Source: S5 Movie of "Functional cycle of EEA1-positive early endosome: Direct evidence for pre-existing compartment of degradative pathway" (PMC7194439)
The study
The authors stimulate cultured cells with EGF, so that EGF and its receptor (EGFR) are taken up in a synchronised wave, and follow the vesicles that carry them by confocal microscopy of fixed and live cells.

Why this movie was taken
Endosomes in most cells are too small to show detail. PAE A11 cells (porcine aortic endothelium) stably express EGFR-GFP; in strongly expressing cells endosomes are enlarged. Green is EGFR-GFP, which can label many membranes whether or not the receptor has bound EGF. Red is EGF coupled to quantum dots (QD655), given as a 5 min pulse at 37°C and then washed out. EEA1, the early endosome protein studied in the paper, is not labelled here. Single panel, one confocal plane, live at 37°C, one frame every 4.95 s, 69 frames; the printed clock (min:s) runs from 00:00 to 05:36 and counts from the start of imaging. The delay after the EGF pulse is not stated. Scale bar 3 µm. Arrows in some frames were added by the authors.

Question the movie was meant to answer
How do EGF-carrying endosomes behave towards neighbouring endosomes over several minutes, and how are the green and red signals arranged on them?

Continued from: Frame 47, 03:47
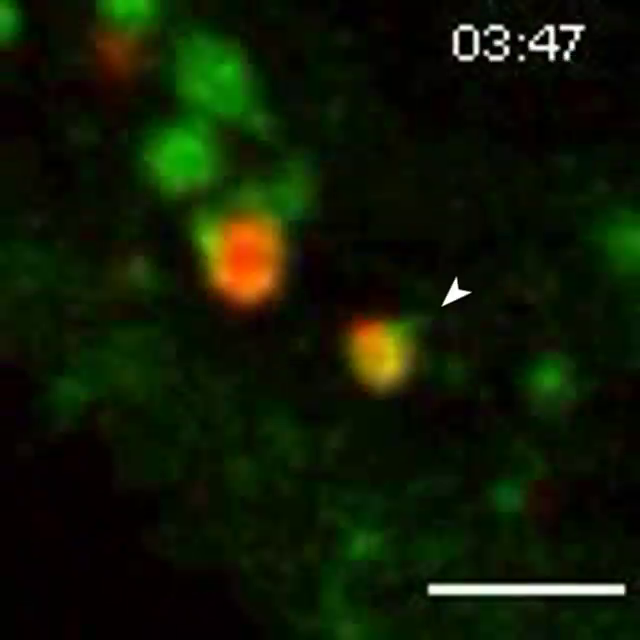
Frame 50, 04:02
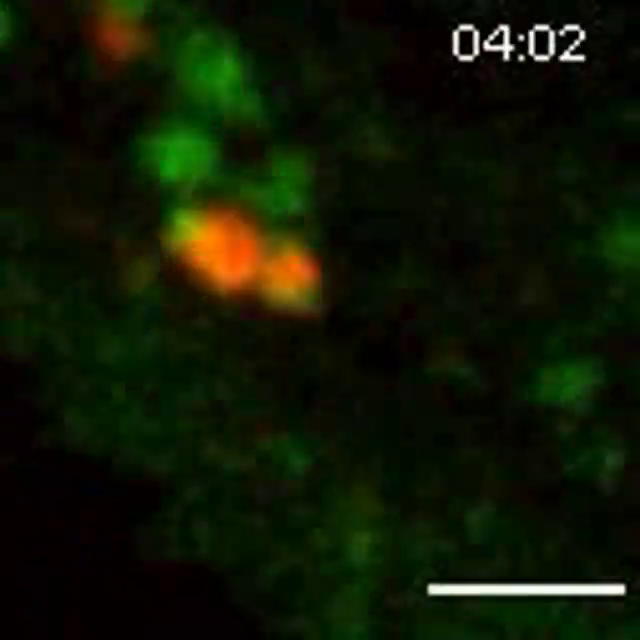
The smaller EGF endosome is drawn back to the large one, apparently along a thin EGFR-bearing membrane bridge. By 03:52 it has moved about 0.7 µm, and a fine EGFR-GFP strand with no detectable EGF-QD, marked by the authors' arrowhead, spans the remaining gap of about half a micrometre. The strand meets the large endosome's flank beside the first cluster compartment, the one it has been docked against, so its origin is uncertain. It may be the 03:47 process swung around, or a tubule from the large endosome or that compartment. Containing receptor and spanning far more than the roughly 25 nm tethers seen between late endosomes in HeLa cells (PMC8186482), it is probably membrane rather than a protein tether alone.

Another 0.8 µm step brings the endosomes into contact by 03:57, with no strand resolved. Approach slows by 04:02, when their centres are about 1.1 µm apart, down from 2.5 µm. The large endosome scarcely moves, so tubule retraction, motor transport or both could explain this.

A waist and separate EGF-QD cores persist, indicating renewed docking without proven fusion. The bridge makes a connecting role for such processes more plausible than recycling alone.

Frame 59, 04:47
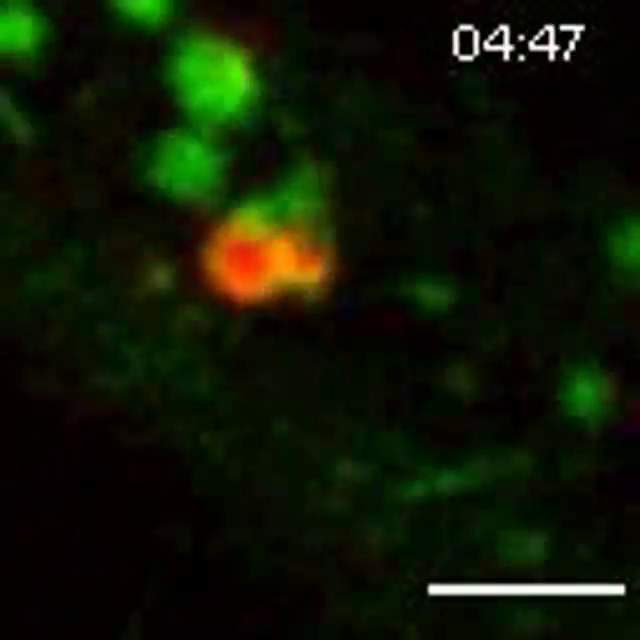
The two EGF endosomes now stay docked, holding their longest unbroken contact so far in the sampled frames, about 50 s since 03:57, and they pivot as a unit. Their centres remain about 0.8–1.1 µm apart while the line between them turns by some 20–30°, mostly between 04:07 and 04:27, bringing the smaller one against the first cluster compartment. Moving together suggests a firmer tether than in the earlier encounter, perhaps with several contacts.

The clear dip in EGF-QD at the junction at 03:57 has filled in by about 04:22 and does not return. The compartments are still told apart by receptor: at 04:42 and 04:47 EGFR-GFP rings the large endosome's core completely, and its brightest part is a band across the junction, with a waist outside. This fits two limiting membranes pressed together and not yet merged. The continuous EGF-QD could be blur from closely packed cores near the detection ceiling, or ligand passing a narrow pore; in HeLa late endosomes, small pores do join hourglass pairs before full fusion (PMC8186482). Rapid full merging has not occurred.

By 04:47 the first compartment's EGFR-GFP meets the large endosome's rim, strengthening the case for contact there, not for fusion. EGFR-GFP brightens across the cluster while peripheral haze fades and a thin EGFR-bearing tubule, about 2 µm long, appears near the cell edge, probably reflecting a focus shift.

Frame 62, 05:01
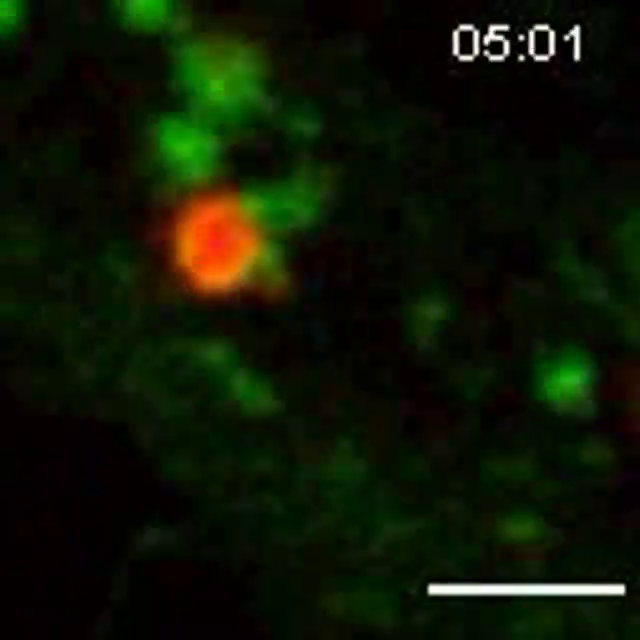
The two EGF endosomes probably fuse here, after about 55 s of docking. At 04:47 a waist and an EGFR-rich band still divide them. By 04:52 both are gone: the pair has rounded into one body, with a single EGFR-GFP rim around one broad, slightly uneven EGF-QD interior, which by 04:56 has become a single core. Such abrupt rounding fits a fusion pore that widens and lets membranes and contents merge, a step driven by SNAREs in other work. The joined body is about 1.4 µm across where the larger endosome alone was about 1.2–1.25, close to what pooling the two volumes would give, and it holds nearly all the EGF-QD the two carried before. That makes it unlikely that the smaller one simply left, and less likely that it slid above or below its partner, although one plane cannot exclude the latter.

The joined body then moves about 0.7 µm, mostly by 04:56, until it touches the second, rounder cluster compartment. It stays against the first, and neither shows clear EGF-QD gain, so contact alone does not cause merging. On its trailing side, a short EGFR-bearing process persists, with a little EGF-QD at its tip by 05:01. This may be a tubule, or part of the smaller endosome not yet incorporated.

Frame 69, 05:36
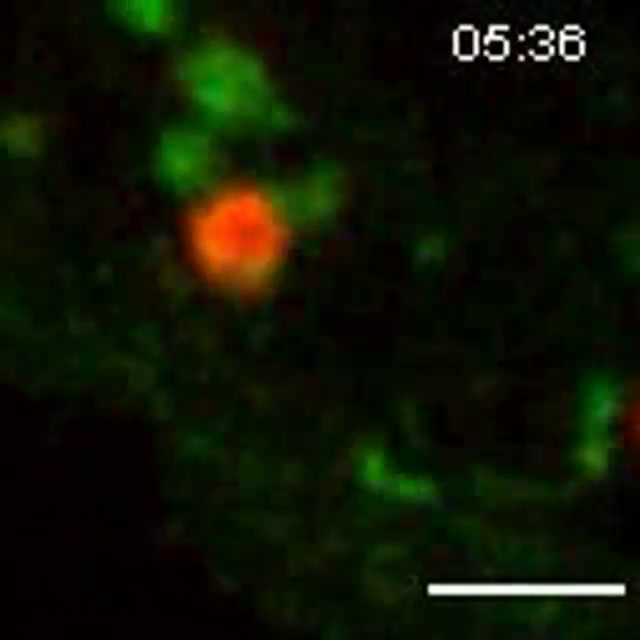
The joined EGF endosome now behaves as one compartment, which strengthens the case for fusion. Over these 35 s no second EGF-QD core or waist reappears and its size and EGF-QD content hold steady, whereas a smaller endosome that had merely slid above or below might be expected to re-emerge; one plane cannot exclude that. The EGFR-bearing process on its trailing side shortens by 05:06, points outward again at 05:11 and persists as an EGFR-rich shoulder until about 05:31. By 05:36 only a slight mixed-label bulge remains, so the process was probably absorbed, or turned out of plane; no release is visible.

The endosome shifts only about 0.3–0.4 µm overall and keeps contact with the second, rounder EGFR-rich compartment. A thin link to the first seems to stretch around 05:11–05:16, then shorten. Neither compartment clearly gains EGF-QD, so docking still does not guarantee fusion.

Elsewhere, thin EGFR-bearing tubules without detectable EGF-QD run near the cell edge, perhaps recycling membrane, and another EGF-carrying endosome comes into view far from the cluster from about 05:11. EGFR-GFP dims across the cluster, more likely through focus or bleaching than receptor loss.

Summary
Endosomes in this EGF-stimulated endothelial cell make repeated, reversible contacts, and one such contact probably ends in fusion. At 00:00 two separate endosomes carry EGF-QD near EGFR-rich compartments with little or no detectable ligand. Both move in stop-and-go steps, probably driven by microtubule motors. The larger repeatedly leaves and rejoins the EGFR-rich cluster, sometimes with a thin EGFR-bearing strand between them, as if held by an elastic tether. From 01:43 it meets the smaller EGF endosome; they pivot and stay close until 02:33, then separate by 02:38 without visible fusion. The smaller extends an EGFR-bearing process at 03:47, a strand spans the gap at 03:52, and the two touch by 03:57. They stay docked for about 55 s, with an EGFR-rich band still between them at 04:47. By 04:52 the band and waist are gone, and one body, about 1.4 µm across and holding nearly all of both EGF-QD loads, stays single to 05:36. In other work, Rab5 and EEA1 support docking and SNAREs drive fusion; none is labelled here.

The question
The movie answers partly. EGF endosomes touch, pivot, part and re-dock with neighbours (01:43–02:38, 03:57–04:47), and one pair probably fuses (04:47–04:56). Contacts with the EGFR-rich cluster produce no clear fusion or EGF-QD gain. EGF-QD usually forms a compact core with EGFR-GFP around it or in one-sided domains (00:00, 02:23 in the smaller endosome, 03:08–03:13), while thin processes carry EGFR-GFP without detectable EGF-QD (02:53, 03:47, 03:52). This fits ligand in the lumen and receptor on the limiting membrane. One plane, blur, focus drift and 5 s sampling leave attachment, overlap and exact label position uncertain.

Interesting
1. The EGF endosome probably fuses with another EGF endosome but not with EGFR-rich neighbours it touches for longer. Fusion competence may depend on compartment identity, such as Rab or phosphoinositide content. Carrying EGF is not enough: in another movie of this study (S7), EGF-bearing endosomes in the same cell line stay clustered for minutes with separate rims. Confidence is moderate for the contrast but low for the cause, with only one fusion. Test by imaging many pairs in fast 3D with tagged EEA1, Rab5, Rab7 and Rab11.

2. An EGFR-bearing strand precedes the smaller endosome's return (03:52), so membrane tubules may help endosomes capture one another. Confidence is low to moderate: the strand's origin and any pulling are unresolved, and recycling tubules also extend from fusing late endosomes in other cells, on sides away from the contact (PMC8186482). Test with super-resolution or correlative electron microscopy, by laser-cutting strands, and by acutely disrupting microtubules.

3. The first encounter fails, but the second leads to probable fusion. Firmer docking or maturation between encounters may matter, though chance could explain it. Confidence is low. Test by relating dwell time and EEA1 at contacts to fusion across many pairs, with acute EEA1 depletion and a content-mixing assay.

